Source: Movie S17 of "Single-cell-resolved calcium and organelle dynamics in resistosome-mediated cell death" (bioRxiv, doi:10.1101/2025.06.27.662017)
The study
The authors use a copper-inducible system in Nicotiana benthamiana leaves to switch on the pathogen effector AVRblb2. With the sensor Rpi-blb2 it activates the helper immune receptor NRC4, which forms a resistosome and triggers hypersensitive cell death. They film calcium and organelles in living leaf cells.

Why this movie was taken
It follows the tonoplast (vacuole membrane). Leaves transiently express Rpi-blb2, copper-inducible AVRblb2, the copper-responsive activator CUP2-p65, NRC4-GFP and AtTPK1-mOrange2; copper was applied two days after agroinfiltration, before confocal imaging. Three panels, left to right: TPK1-mOrange2 (magenta, tonoplast marker), NRC4-GFP (yellow), merge. The printed clock, read as h:min:s, runs from -14 min 22 s to 28 min 17 s over 200 frames, about 13 s apart; zero is a reference point the authors set from the NRC4-GFP channel, not the moment of copper addition. Scale bar 20 µm. Whether frames are single planes or projections is not stated.

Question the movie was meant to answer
Does the tonoplast marker signal change around NRC4 activation, and if so when, where and how, relative to the NRC4-GFP signal?

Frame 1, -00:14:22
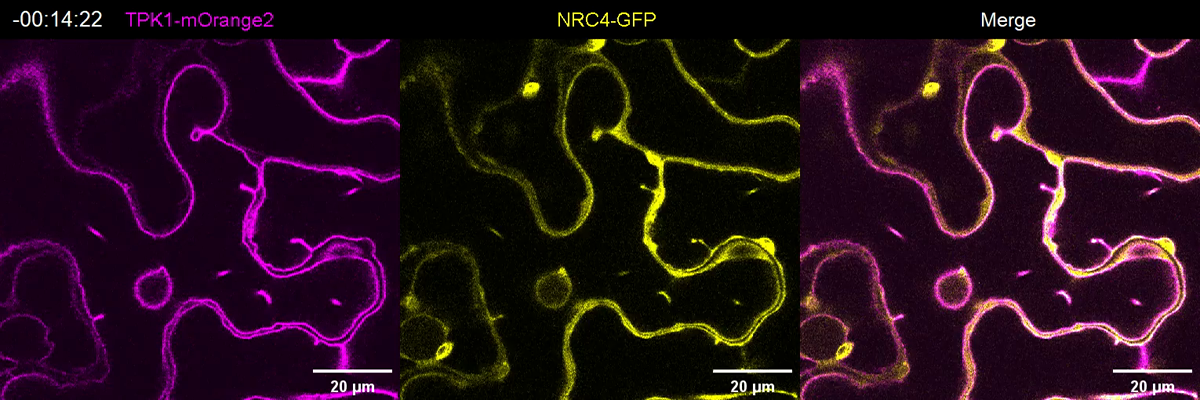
These are lobed leaf epidermal pavement cells, each filled mostly by a central vacuole that stores water, ions and hydrolases and whose turgor presses the cytoplasm into a thin layer against the wall. TPK1, a tonoplast potassium channel, marks the membrane separating the two compartments. NRC4 is the helper receptor: when Rpi-blb2 senses AVRblb2, resting NRC4 should assemble into a resistosome, which for related helpers is known to act at the plasma membrane as a calcium-permeable channel. The experiment asks whether the tonoplast changes around that switch, and whether it does so before or after NRC4.

Copper has already been applied, but these cells still look structurally intact. The tonoplast is continuous, and where neighbours meet, paired TPK1 outlines follow their two vacuoles on either side of the shared wall. NRC4 lies mainly in the peripheral cytoplasm, leaving the vacuole lumens dark, so there is no sign of mixing. Short TPK1- and NRC4-bearing rods within the lumens are probably cytoplasmic strands cut by the optical plane, and the small ring enclosing NRC4 signal may be a cytoplasmic fold or strand in cross-section. NRC4 brightness varies between cells, as expected of transient expression, and its few compact bright bodies could be local cytoplasmic pockets or aggregates; alone they do not show activation.

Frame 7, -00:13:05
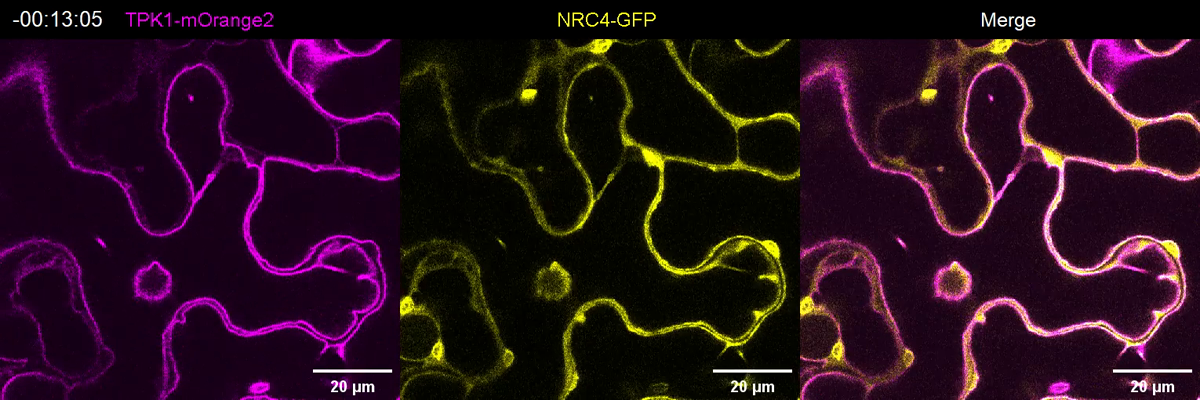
The cells are actively remodelling their cytoplasm around intact vacuoles. In the interior lobe, a TPK1- and NRC4-bearing strand extends from the wall junction and reaches the opposite margin by about -13:56. That link is then lost from view, and a new thin one spans the gap by -13:18. Nearby, an NRC4-rich cytoplasmic swelling on the wall at -13:31 becomes a projection 13 s later, then a complete bridge to the facing margin. This supports the earlier reading of the rods as cut transvacuolar strands: tubes of cytoplasm sheathed by tonoplast. In other plant cells, actin and myosin drive such turnover, which probably continues here, although strands drifting through focus could also contribute.

The tonoplast bends and is redistributed without visible rupture, and NRC4 stays out of the lumens. The broad TPK1 patch in the upper neighbour is probably tonoplast seen face-on. NRC4 shows no clear new clustering at the cell periphery, so this motion is best taken as pre-response baseline.

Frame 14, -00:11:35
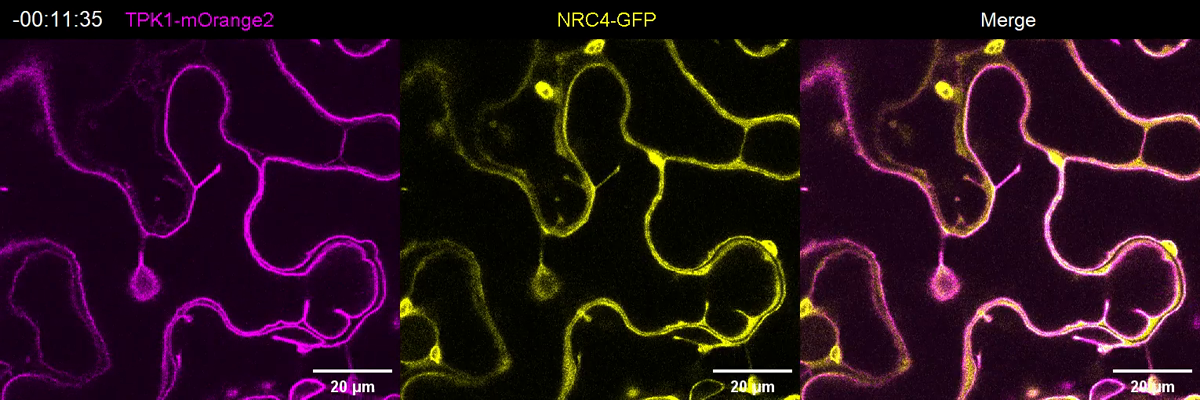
The cells are still turning over their transvacuolar strands, with no sign yet of an NRC4 response. Across the interior lobe, the strand between wall junction and opposite margin disappears from view at -12:52 and is complete again at -12:39. By -12:14 only its junction end is clear, and by -11:48 only its opposite end, while a small swelling stays near mid-span. One strand tilting through the optical plane probably explains this, so some of the "loss" and "extension" described earlier may be focus rather than rebuilding.

The tonoplast-sheathed ring draws out into a teardrop and is visibly tethered to the lobe tip by -11:35, which supports a cytoplasmic pocket hung on a strand. The upper neighbour's TPK1 patch gives way to a thin line, as expected of a tilted tonoplast sheet. Near the lower margin, rounded TPK1 rings come and go, possibly tonoplast folds or bulbs, which healthy vacuoles also form. The tonoplast remains continuous, NRC4 stays out of the lumens, and no new peripheral clusters appear.

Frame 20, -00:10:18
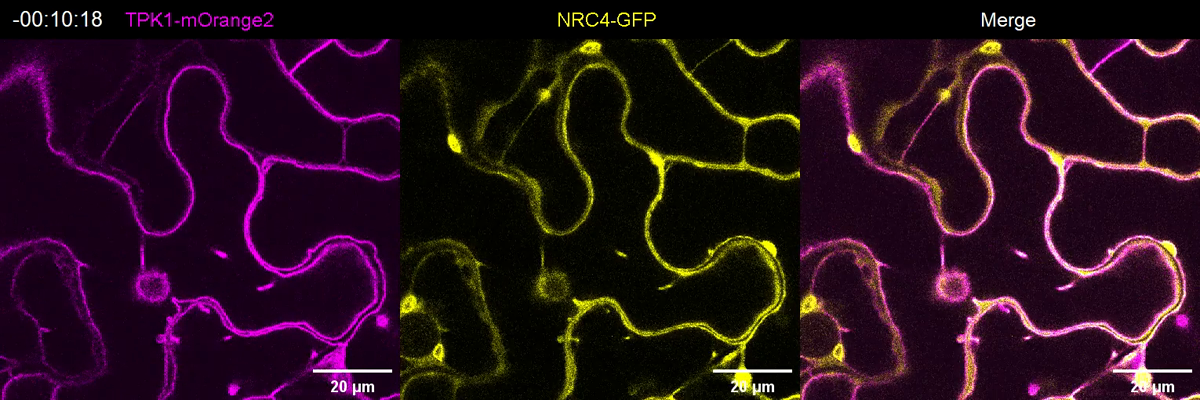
The cells are still in baseline strand turnover, with intact vacuoles and no NRC4 response. On the wall below the interior lobe's junction, a tiny TPK1- and NRC4-bearing bud appears at -11:09 and lengthens stepwise to several micrometres by -10:31. By -10:18 only a detached rod remains in view, its base probably out of the optical plane. This steady growth suits a strand being pulled out by actin and myosin, though tilting could mimic it. Nearby, a strand linking facing walls at -10:56 is down to a fork-tipped stub 13 s later.

The tethered pocket rounds up again, with a TPK1 rim around weaker NRC4 signal, perhaps cytoplasm wrapping an organelle. An NRC4-bright body appears on the upper neighbour's margin at -11:22 and stays, with tonoplast bulging around it. Another lies along a long strand by -10:18, favouring mobile cytoplasmic pockets or aggregates over activation clusters. Peripheral NRC4 remains smooth and the lumens dark.

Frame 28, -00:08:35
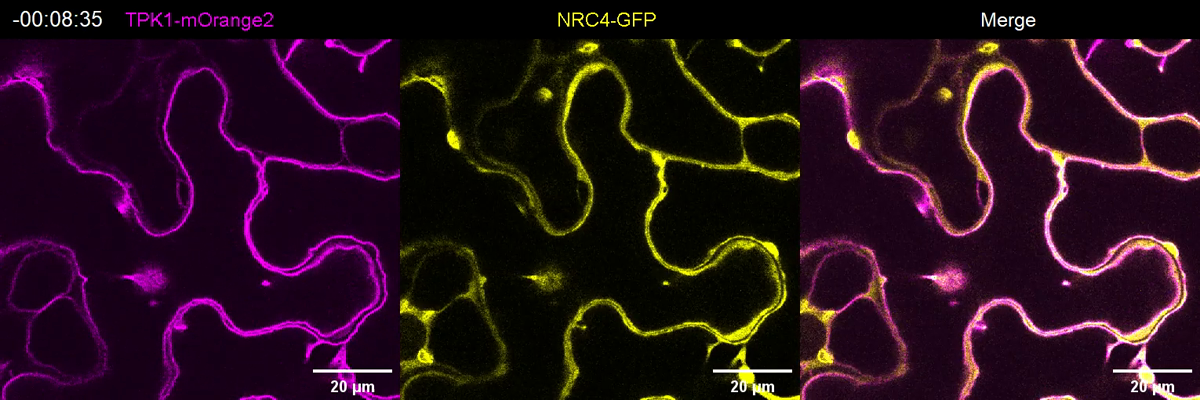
The cells are still rearranging their cytoplasm around intact vacuoles, with no NRC4 response. The suspended pocket now behaves like a hub between strands. It is tethered to the lobe tip until about -09:39, when a short link also joins it to the wall below. Both links are out of view by -09:26, and by -08:35 it tapers into a new strand toward the lower-left neighbour. NRC4 occupies its centre at -09:26, which weakens the wrapped-organelle idea and favours a cytoplasmic junction.

In that neighbour, NRC4-bearing cytoplasm gathers into a wedge at the margin by -08:48, then narrows into a TPK1-sheathed bridge that divides the lumen in this plane. On the wall below the pocket, a TPK1-rich, NRC4-poor triangle opens around -09:39 and shrinks to a small fold by -08:48, probably a tonoplast sheet seen face-on. Cytoplasm briefly pools in the interior lobe's tip at -09:13, consistent with streaming. The lumens stay dark, and peripheral NRC4 shows no new clusters.

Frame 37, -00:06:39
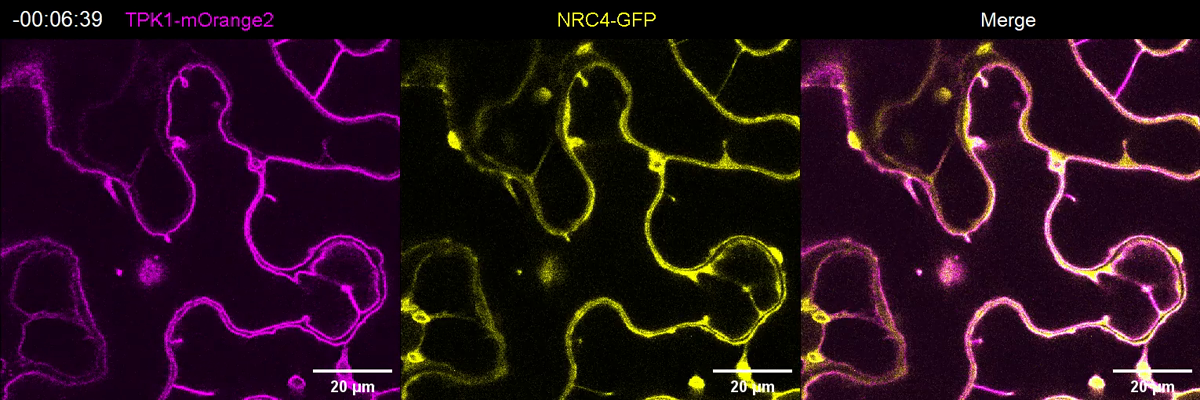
The cells are still in baseline strand turnover, with continuous tonoplasts and no NRC4 response. The clearest sequence is on the wall shoulder below the suspended pocket. A small tent of TPK1-sheathed cytoplasm rises there by -07:56, and by -07:31 two strands lean toward each other from its flanks. At -07:18 there is a single strand reaching toward the upper lobe; it thins by -07:05 and is out of view by -06:39. This looks like two strands zipping together, which is known in other plant cells, where actin-myosin pulling and membrane tension drive it, although tilt through the plane could contribute.

The pocket's strand reaches the lower-left neighbour's margin at -07:56, but only a stub remains there by -07:31. The pocket itself stays in place as its links come and go, so it may be anchored to cytoplasm outside this plane rather than hanging freely on them. A bridge across the right-hand lobe also appears, breaks up in view and is replaced by another. The lumens stay dark, and peripheral NRC4 shows no new puncta.

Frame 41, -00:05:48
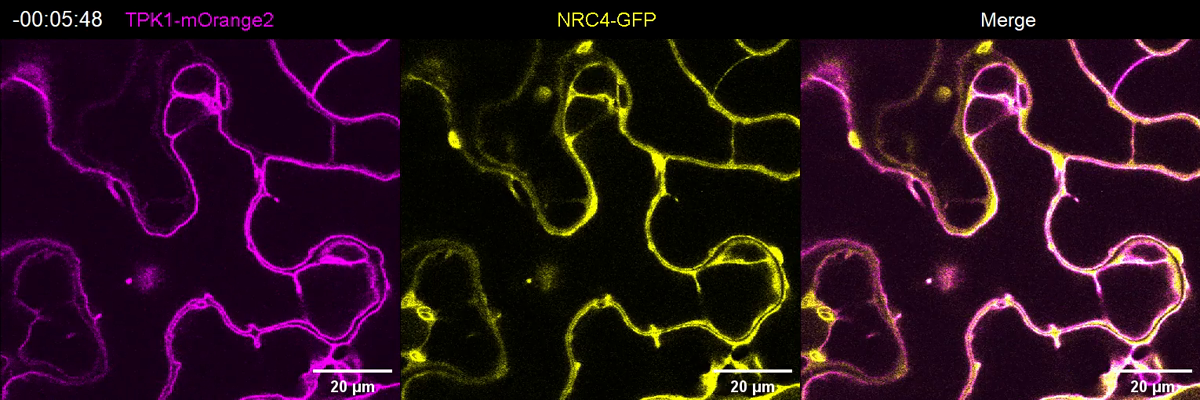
The cells are still in baseline turnover, and cytoplasm is now crossing the neck of the upper lobe as sheets as well as threads. At -06:26 a TPK1-sheathed projection and an NRC4-rich wedge face each other across the neck. A broad membrane fold joins the margins by -06:13, tightens into a straight, TPK1-rich, NRC4-poor band at -06:01, and gives way to thinner bridges deeper in the lobe by -05:48. The band is probably two tonoplasts pressed close around little cytoplasm. Actin-myosin pulling could slide and split it, though focus drift may contribute.

In the upper-right cell, an NRC4-filled cytoplasmic tent shrinks as a thin bridge reaches the facing wall, consistent with cytoplasm being drawn into the strand. A strand also spans the right-hand lobe's mouth from -06:26, fading near its far end by -05:48. The suspended pocket briefly shows a TPK1 rim around NRC4 without links in this plane, which fits anchorage elsewhere. The lumens stay dark, and peripheral NRC4 shows no new puncta.

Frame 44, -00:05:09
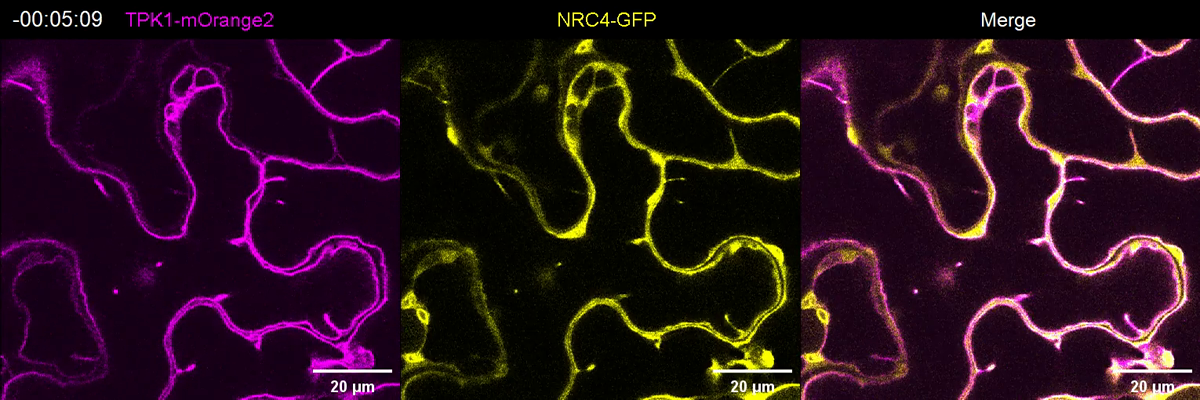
The cells are still in baseline turnover, but cytoplasmic sheets in the upper lobe are now folding back onto one flank. The membranes that spanned its neck at -05:48 have left the far margin by -05:35, and by -05:22 they form a row of small TPK1-rimmed chambers along the near margin; fewer, less regular ones remain by -05:09. NRC4 surrounds these chambers but stays out of their lumens, so they are probably vacuolar folds or bulbs, perhaps still joined to the main vacuole outside this plane. Loss of a strand's far anchorage, followed by actin-myosin or membrane-tension recoil, could produce this within seconds.

Elsewhere, the strand at the right-hand lobe's mouth shortens to a stub and is lost from view, while the lens-shaped vacuolar pocket beside it narrows and NRC4-bearing cytoplasm occupies the site. In the upper-right cell, the bridge retracts, leaving a cytoplasmic tent that puts out a new strand by -05:09. Despite this folding, no tonoplast rupture or new peripheral NRC4 puncta are visible.

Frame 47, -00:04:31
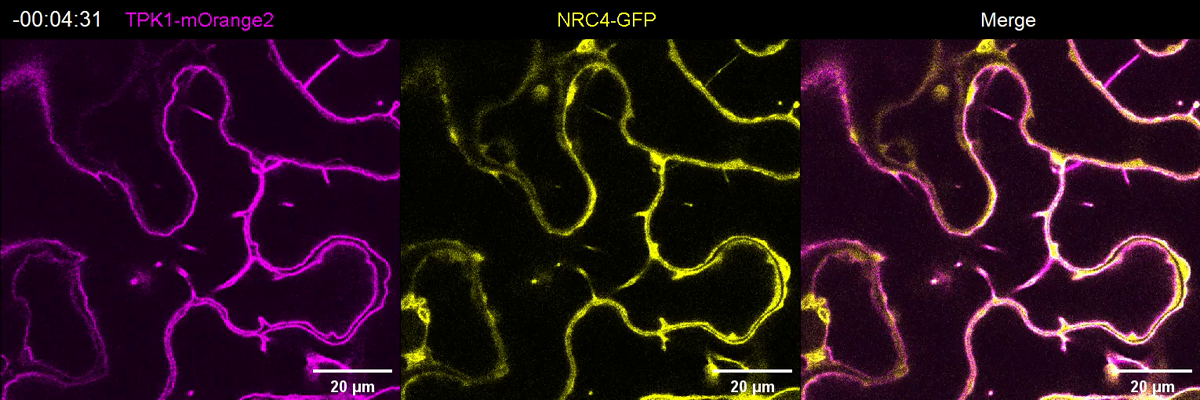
The cells are still in baseline turnover, and the folded tonoplast in the upper lobe has smoothed back against its flank. The row of chambers is down to an elongated pocket and a thin strand by -04:56, a small remnant by -04:43, and an almost smooth margin by -04:31. Such rapid clearing, without NRC4 entering the lumen, supports folds still continuous with the main vacuole, which could flatten or merge back without rupture.

At the mouth of the right-hand lobe, a stub on the wall shoulder lengthens by -04:56. A detached rod lies mid-gap by -04:43, and by -04:31 it joins the opposite margin beside an NRC4-rich swelling, probably cytoplasm feeding the strand, while its original end is out of view. Below the wall junction, a strand shifts toward the corner and becomes a TPK1-rich, NRC4-poor fold, as if sliding and flattening there. In the upper-right cell, the tent's strand reaches the facing wall at -04:56, then is gone by -04:43. Peripheral NRC4 shows no activation-like clustering.

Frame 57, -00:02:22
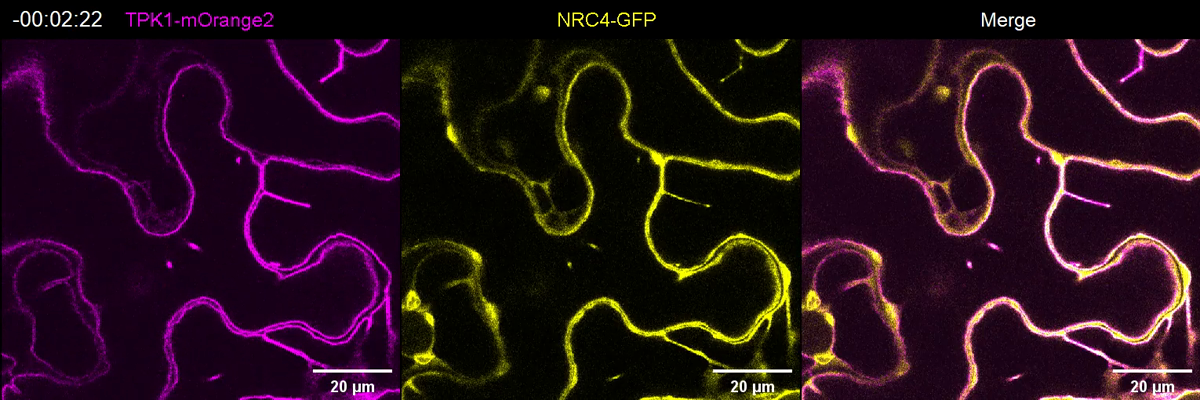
The large central cell, whose upper and right-hand lobes did most of the recent folding, is going quiet while its neighbours keep working. Its upper-lobe lumen is clear of strands by about -03:52. The strand at its right-hand lobe's mouth is a stub at -04:05 and gone by -03:26, leaving short rods in mid-vacuole, and the suspended pocket fades to a haze, probably leaving focus. Fewer strands alone could be a lull, so linking this to coming NRC4 activation would be a guess.

The strand below the wall junction, which stays almost fixed from -04:05, belongs to the right-hand neighbour, and the long strand present by -03:26 on the lower wall belongs to the lower neighbour. In the upper-left cell, NRC4-bearing cytoplasm collects in the lobe tip and TPK1-lined bridges divide it into NRC4-free chambers by -02:22.

TPK1 holds at baseline until about -02:45. By -02:22 it may be starting to dip along most walls of the central cell, by roughly 8-24%, against less than 10% on walls between other cells. NRC4 shows no new fixed puncta.

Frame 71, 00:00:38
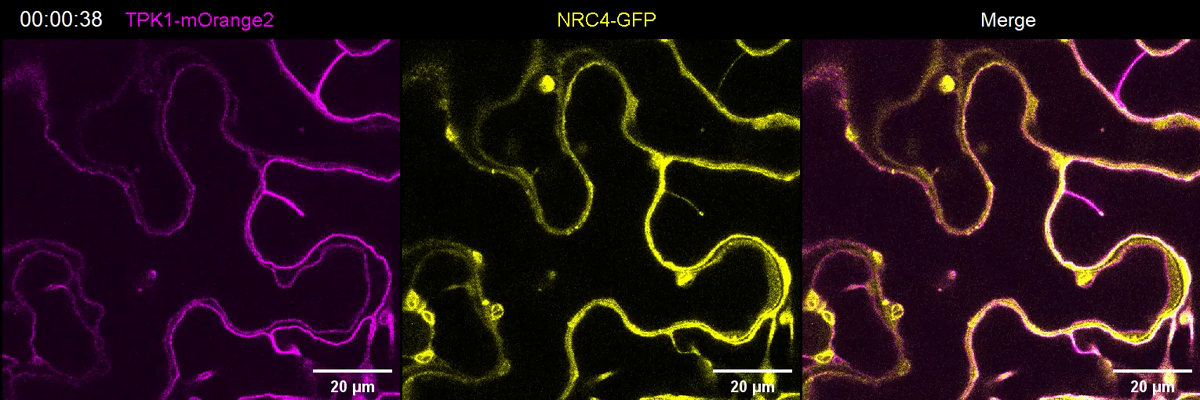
The central cell alone crosses into a new state just before the authors' zero: it loses tonoplast signal, its strands break up, and its vacuole draws back from the wall. TPK1 along its walls drops from about -02:22, falls by a third to a half by -01:05, and by zero stands at 35-65% of baseline, while walls between other cells keep over 80%. Where the two tonoplasts resolve, at the right-hand lobe and along the lower-left cell, the central cell's membrane fades and the neighbour's across the wall stays bright. NRC4 in the same walls shows no matching fall, so bleaching or focus alone cannot explain a drop confined to one cell.

From about -02:09 short TPK1-bearing rods scatter through the central vacuole; by -00:39 one small ringed body remains and no new strands form. These are probably fragmenting strands, as loss of actin support would predict, though no actin marker is present. In the right-hand lobe the tonoplast moves about 2 µm inward from about -01:44, and an NRC4-filled layer replaces it.

Tiny NRC4 dots emerge on the upper lobe's margin around zero, after most of the TPK1 fall. The hooked strand below the junction lies in the still-mobile right-hand neighbour. NRC4 stays out of the lumens.

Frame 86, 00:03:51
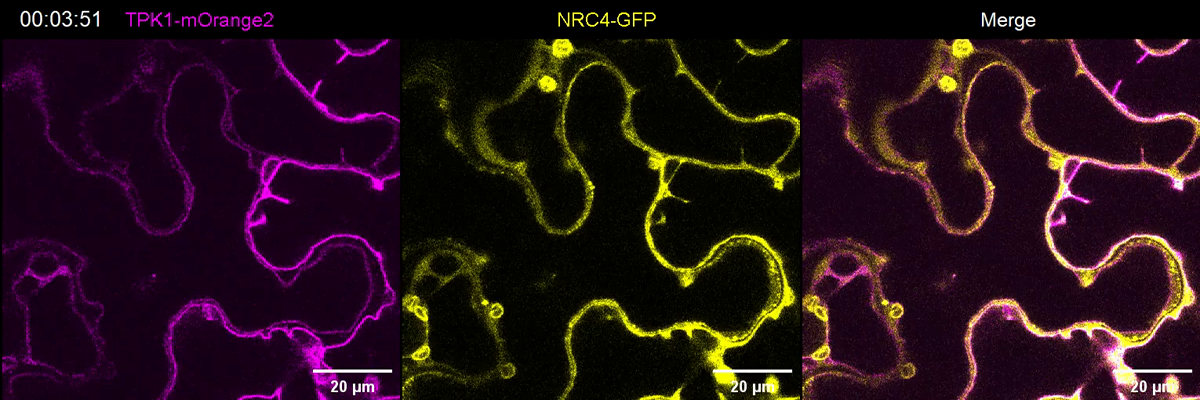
The central cell stays arrested after zero while its neighbours resume vigorous strand turnover, which separates a single-cell response from a tissue-wide one. Its upper lobe stays empty of strands, and its main lumen holds only the small ringed body. Its TPK1 stays low without clear further loss, and the NRC4-filled layer in its right-hand lobe stays thick without widening, so the vacuole is neither recovering nor visibly collapsing.

NRC4 dots now mark the central cell's upper-lobe margin clearly. The margin becomes markedly more punctate between zero and about 02:30, and the dots hold their positions for over a minute, unlike the shifting cytoplasm of the baseline. In other work, activated NRC4 forms puncta at the extrahaustorial membrane and to a lesser extent the plasma membrane (PMC10410763), so resistosome clusters are probable here.

In the right-hand neighbour, the bent strand shortens and leaves view by 01:42, a TPK1-rich sheet fills the corner at 02:21, and a strand is back at 02:47. In the lower cell, a loop straightens into a strand tied to an NRC4-rich mass, which sits against the wall among TPK1-rich folds by 03:51. The lower-left cell encloses an NRC4-free chamber. NRC4 stays out of all lumens.

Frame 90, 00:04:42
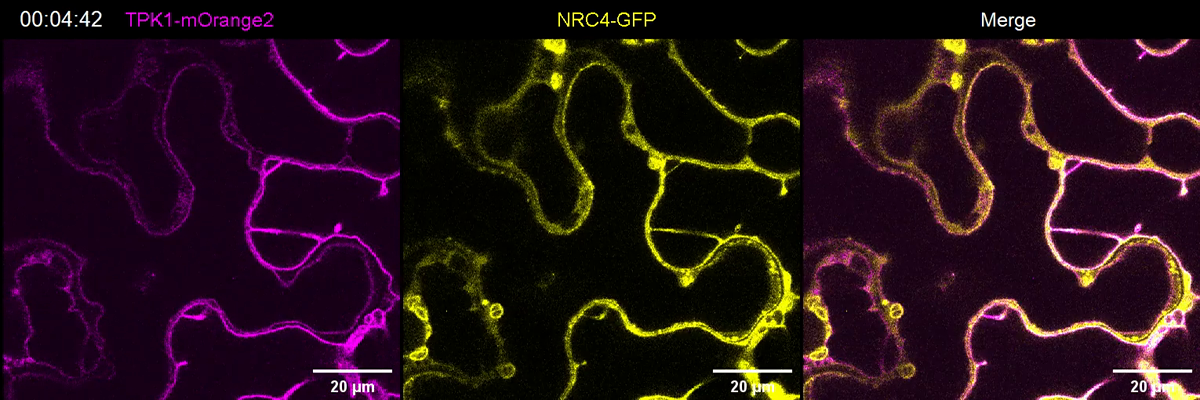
Motility now differs sharply between cells: the central cell is still, while the cells around it keep pulling cytoplasm through intact vacuoles. In the right-hand neighbour, a stub below the wall junction stays short through 04:17, becomes a straight strand of about 11 µm by 04:30 and meets the opposite margin, roughly 18 µm away, by 04:42. That pace is within known actin-myosin speeds in plant cells, though a strand tilting into focus could mimic it. The motor system there is working, on the other side of a wall from the arrested cell.

In the lower cell, the NRC4-rich mass shrinks as cytoplasm builds up along the wall it shares with the right-hand lobe, with NRC4-free chambers beside it, probably vacuolar folds. On the upper-left cell's lobe, a bright NRC4 body at 04:04 spreads into a thicker layer by 04:42, which favours mobile cytoplasm over a fixed cluster.

In the central cell's thick right-hand layer, NRC4 is growing grainier than it was near zero, as if dispersed receptor is gathering into clusters. Its upper-lobe dots stay in place and its TPK1 stays low. No tonoplast rupture is visible.

